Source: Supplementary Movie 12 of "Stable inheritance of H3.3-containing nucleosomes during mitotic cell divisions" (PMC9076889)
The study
The authors fuse a SNAP tag to histone H3.1 or H3.3 at the endogenous gene in mouse embryonic stem (ES) cells, label the histone already present with a fluorescent dye, wash the dye out, and follow the labelled (parental) histone in single living cells. They compare wild type with mutants in replication proteins and histone chaperones.

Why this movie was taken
It is the Pole4 knockout in a set of H3.3-SNAP movies that also includes wild type, Pole3 knockout and Mcm2-2A. Pole4 is a subunit of the leading-strand DNA polymerase ε. Red is TMR on H3.3-SNAP labelled before filming; H3.3 made after the wash-out is not labelled. Single panel, one channel. Spinning-disk confocal; each frame is a maximum projection of a z-series (3-µm steps, 21 µm deep). Frames were collected every 20 min; no clock is printed. The file has 37 frames. Scale bar 10 µm.

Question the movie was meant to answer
In cells lacking Pole4, what happens to the amount and distribution of previously labelled H3.3 as a cell goes through its cell cycle?

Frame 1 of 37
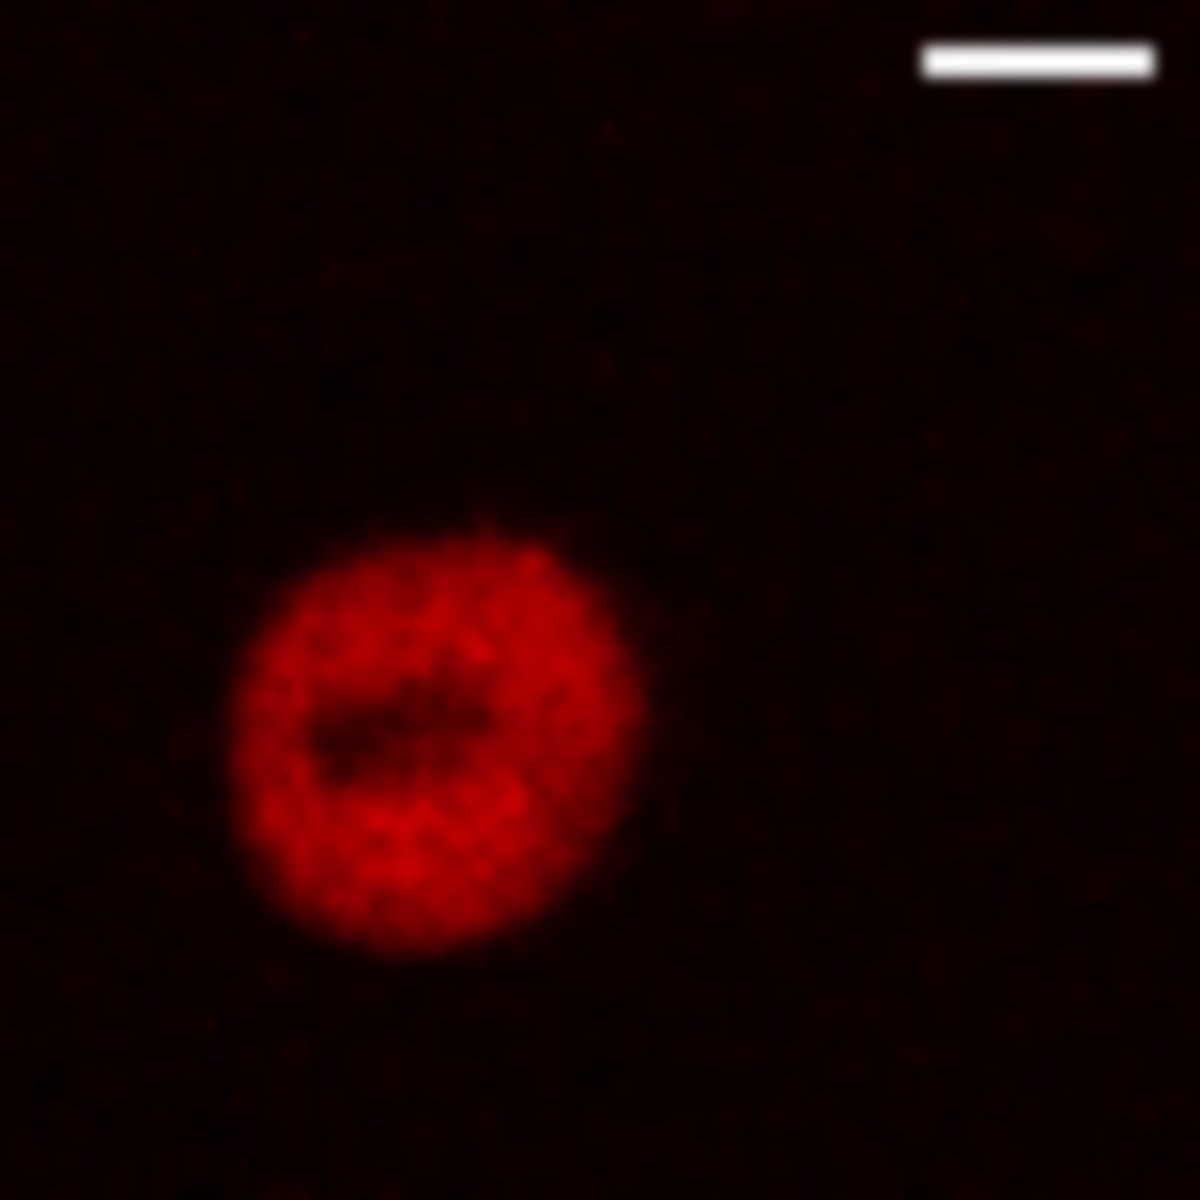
This ES cell carries parental H3.3 in the nucleosomes of its chromatin, and only the H3.3-SNAP present at labelling carries TMR. H3.3 made since the wash-out is dark, so the signal can be kept, moved, shared between daughters or lost, but not replenished. H3.3 is made throughout the cell cycle and is deposited independently of replication, by HIRA at active genes and by DAXX–ATRX at heterochromatin and telomeres, so old H3.3 can be evicted by turnover at any stage. Replication forks add a second challenge: they dismantle every nucleosome, and the old H3–H4 must be passed to the daughter strands. In other work, Pole3–Pole4 on polymerase ε helps send it to the leading strand, and ES cells depleted of POLE4 alone mostly reroute old histones rather than lose them (PMC11837984). The experiment asks whether parental H3.3 is still retained without Pole4.

The cell is now in interphase: labelled H3.3 fills a rounded nucleus about 18 µm across, with no condensed chromosomes. The label is finely mottled throughout the nucleoplasm, as expected of widely distributed H3.3, and sparse in an elongated central region that is probably the nucleolus, where chromatin is scarce. The surrounding cytoplasm is dark, so little labelled histone sits outside the nucleus. A histone signal alone cannot tell G1, S or G2. This frame sets the starting level for later loss.

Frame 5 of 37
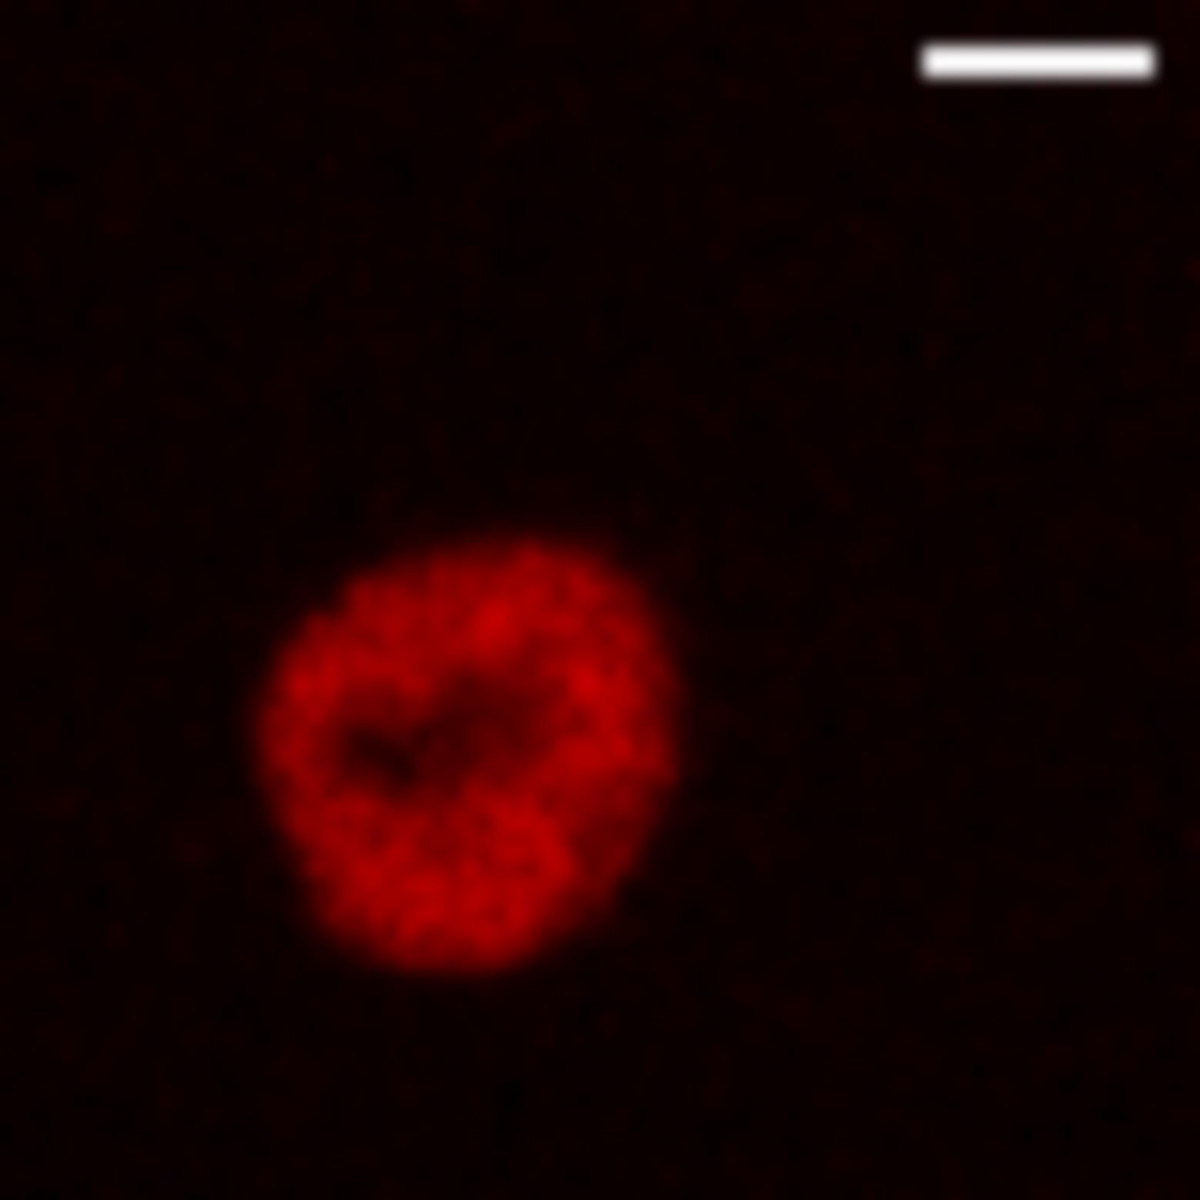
The cell stays in interphase for these 80 minutes and keeps its parental H3.3 in chromatin. The TMR label still fills the nucleus in the same fine mottle; its mean level falls by only a few per cent while the nuclear area grows by about 7%, so the label summed over the projected nucleus is unchanged. Any eviction is therefore too slow to show here, probably because turnover is fast only at limited sites such as active promoters and enhancers, while much H3.3 sits in more stable nucleosomes. A modest loss could still be missed, since a maximum projection does not sum the label through the depth of the nucleus.

The label-poor region persists and moves with the nucleus, which strengthens its reading as a nucleolus and argues against prophase, when nucleoli disassemble. The nucleus is drawn into a longer, angular outline within the first hour and then partly relaxes, probably as the cytoskeleton and any unlabelled neighbours push on the soft ES-cell nucleus. Whether forks are running meanwhile cannot be told, so Pole4's role is not yet tested.

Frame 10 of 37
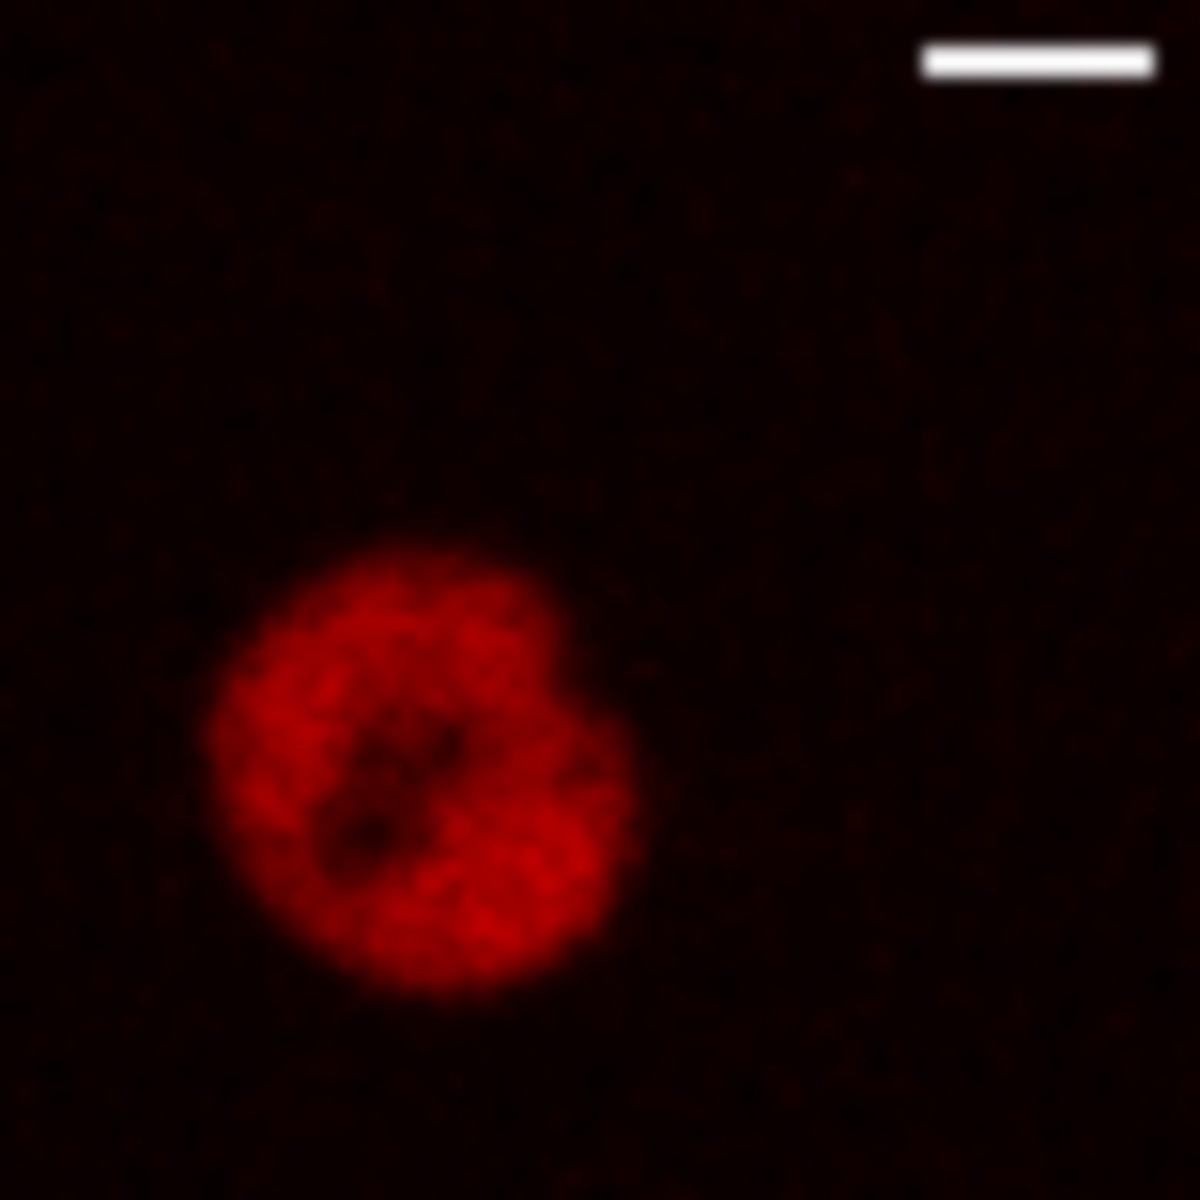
The cell is still in interphase three hours into filming, and its nucleus has begun to turn. The long axis of the nucleolar region swings by about 35° over these 100 minutes with its darker lobe leading the same way, and the chromatin pattern around it matches best after a similar turn, so the nucleus is probably rotating, within the cell or with it.

Parental H3.3 stays nucleus-wide and finely mottled, and the label summed over the nucleus falls by only about 2%. ES cells spend much of their short cycle in S phase, so forks may have run for part of this time; if so, old H3.3 is not lost abruptly without Pole4. A shift of old histones from leading to lagging strand would not show, because both sister strands lie in this one nucleus.

The nucleus rounds up, then a sharp notch forms in one side within the last 20 minutes. Chromatin has been pushed inward there, probably by the cytoskeleton, the centrosome or an unlabelled neighbour. The presumed nucleolar region now looks like two label-poor patches with chromatin between. None of these changes signals mitosis yet, since no chromosomes have condensed.

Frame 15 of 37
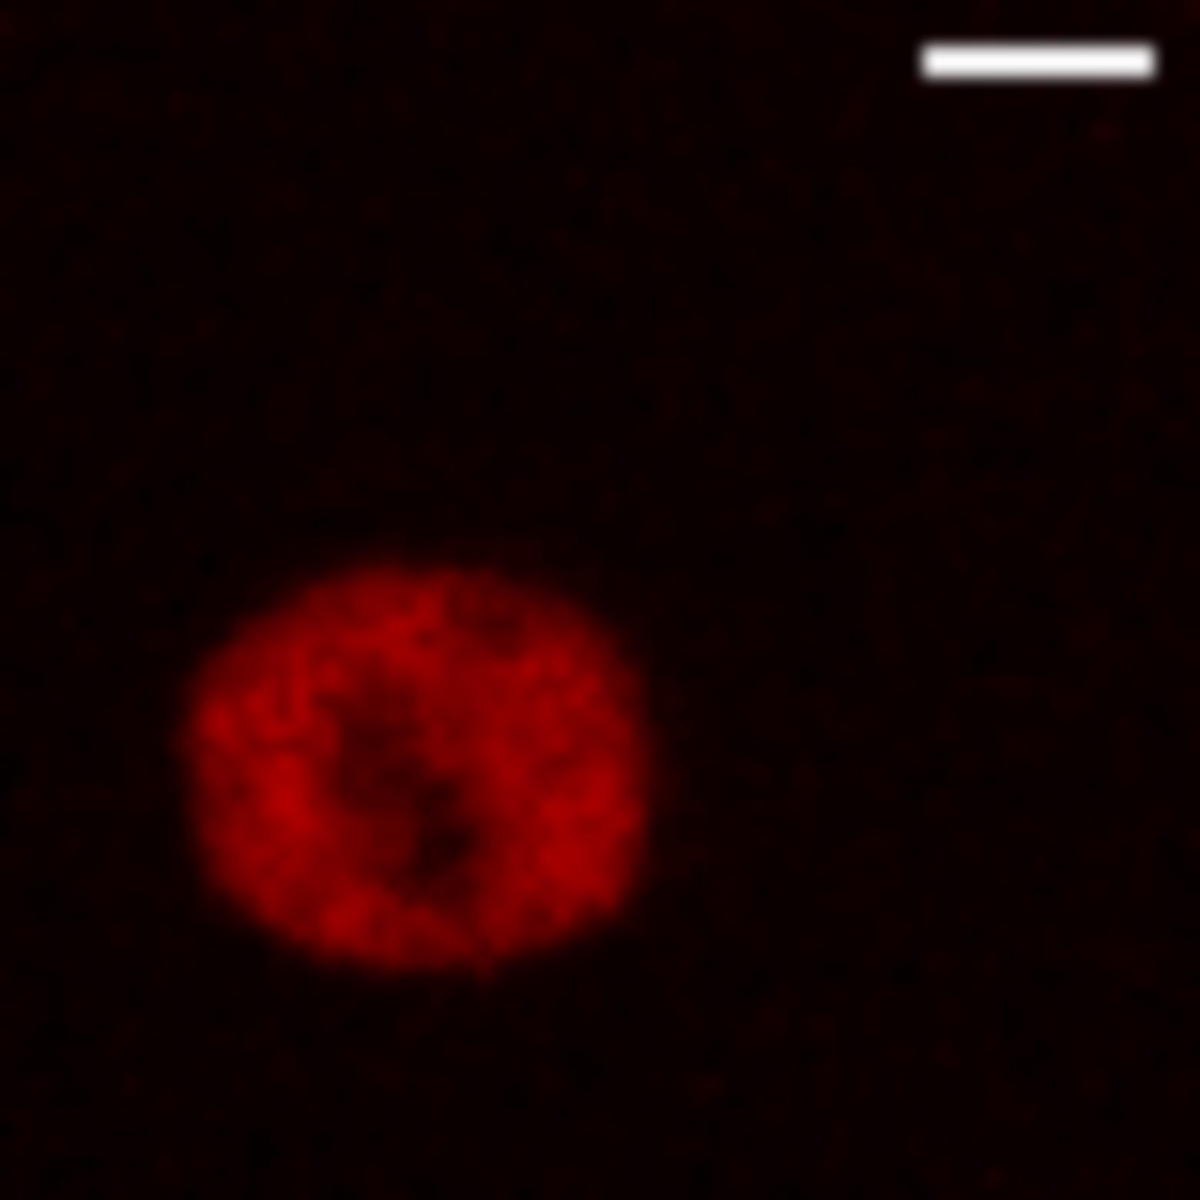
The cell remains in interphase nearly five hours into filming, and its nucleus is probably rotating. The long axis of the nucleolar region keeps swinging in the same direction as before, by a further 70° or so over these 100 minutes, at a steady 10–15° per step, which favours the nucleus turning over nucleoli simply rearranging. In other cell types, dynein pulling on the nuclear envelope along microtubules turns nuclei this way; here the whole cell could instead be turning. The chromatin springs back from the notch, which shallows and is gone within about 40 minutes, so that dent was a passing push on a soft nucleus.

Parental H3.3 stays spread through the chromatin. Its mean level falls by roughly 8% while the nucleus widens by a similar fraction in area, and the label summed over the nucleus drops by only 2–3%, so most of the dimming is the same histone spread over a wider nucleus; slight eviction or bleaching could account for the rest. No chromosomes condense and the nucleoli persist, so mitosis has not begun. Without Pole4, old H3.3 still shows no abrupt loss, though replication itself remains unseen.

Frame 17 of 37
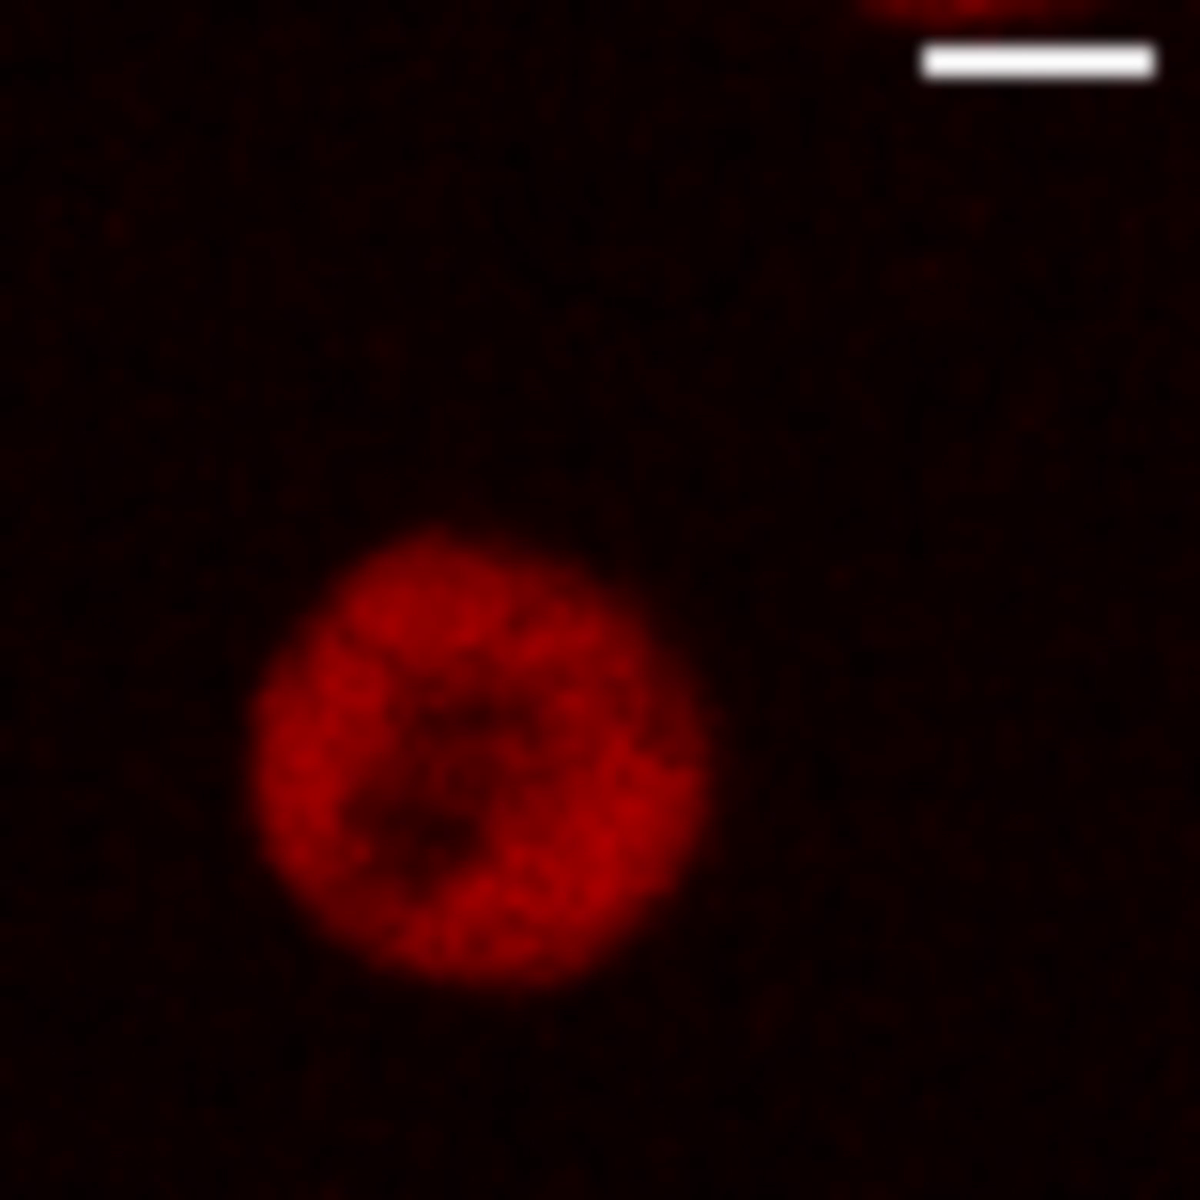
The nucleus reverses its rotation and swings back: having turned one way for more than three hours, its nucleolar axis now moves about 55–60° in the opposite direction within 40 minutes. A label-poor patch at the nuclear edge appears to move round the same way. Two landmarks moving together strengthen the view that chromatin and nucleoli turn as one body. The reversal means the turning force itself has changed sign, as opposing motor pulls on the envelope could produce, though whether the nucleus turns within the cell or with it is still unclear.

The nucleus also yields to changing forces, drawn out toward one side after 20 minutes and nearly round by 40, while shifting about 2–3 µm. Pulling by the cytoskeleton or crawling of the cell could do this. A second labelled nucleus appears at the field edge, so at least one neighbour carries parental H3.3 too.

Parental H3.3 stays spread through the chromatin with no clear loss: the label summed over the nucleus is unchanged. The rounder outline is not evidence of mitosis, since nucleolar regions persist and no chromosomes have condensed.

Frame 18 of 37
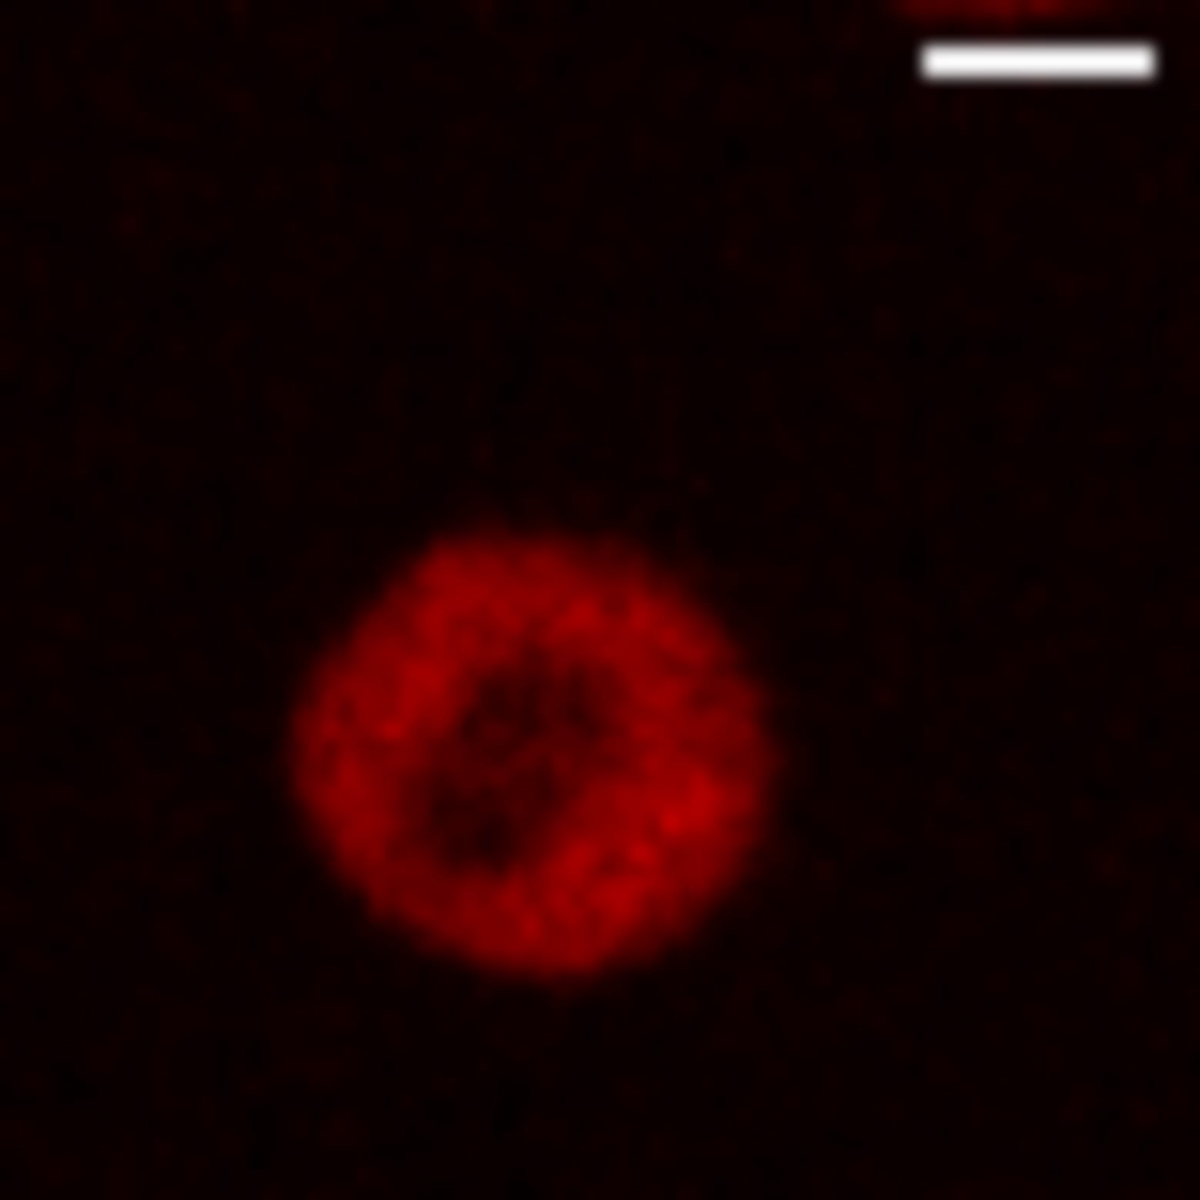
The nucleus has nearly stopped turning: its nucleolar axis keeps almost the same tilt over these 20 minutes, after the fast backward swing. The turning force is therefore intermittent, as would fit a shifting balance of motor pulls on the nuclear envelope, though the motors are not seen. The nucleus also moves 2–3 µm sideways. The neighbour's visible edge shifts roughly half as far in the same direction, so part of this may be movement of the whole colony or stage drift, which weakens cell crawling as the only explanation.

Chromatin now surrounds a broader, more continuous label-poor centre. The nucleoli may be coming together, or a slight tilt or flattening may leave less chromatin above and below them. The nucleus is now about 20 µm across against 18 µm at the start, consistent with interphase growth or flattening. Parental H3.3 stays finely mottled and about as bright, with no condensation.

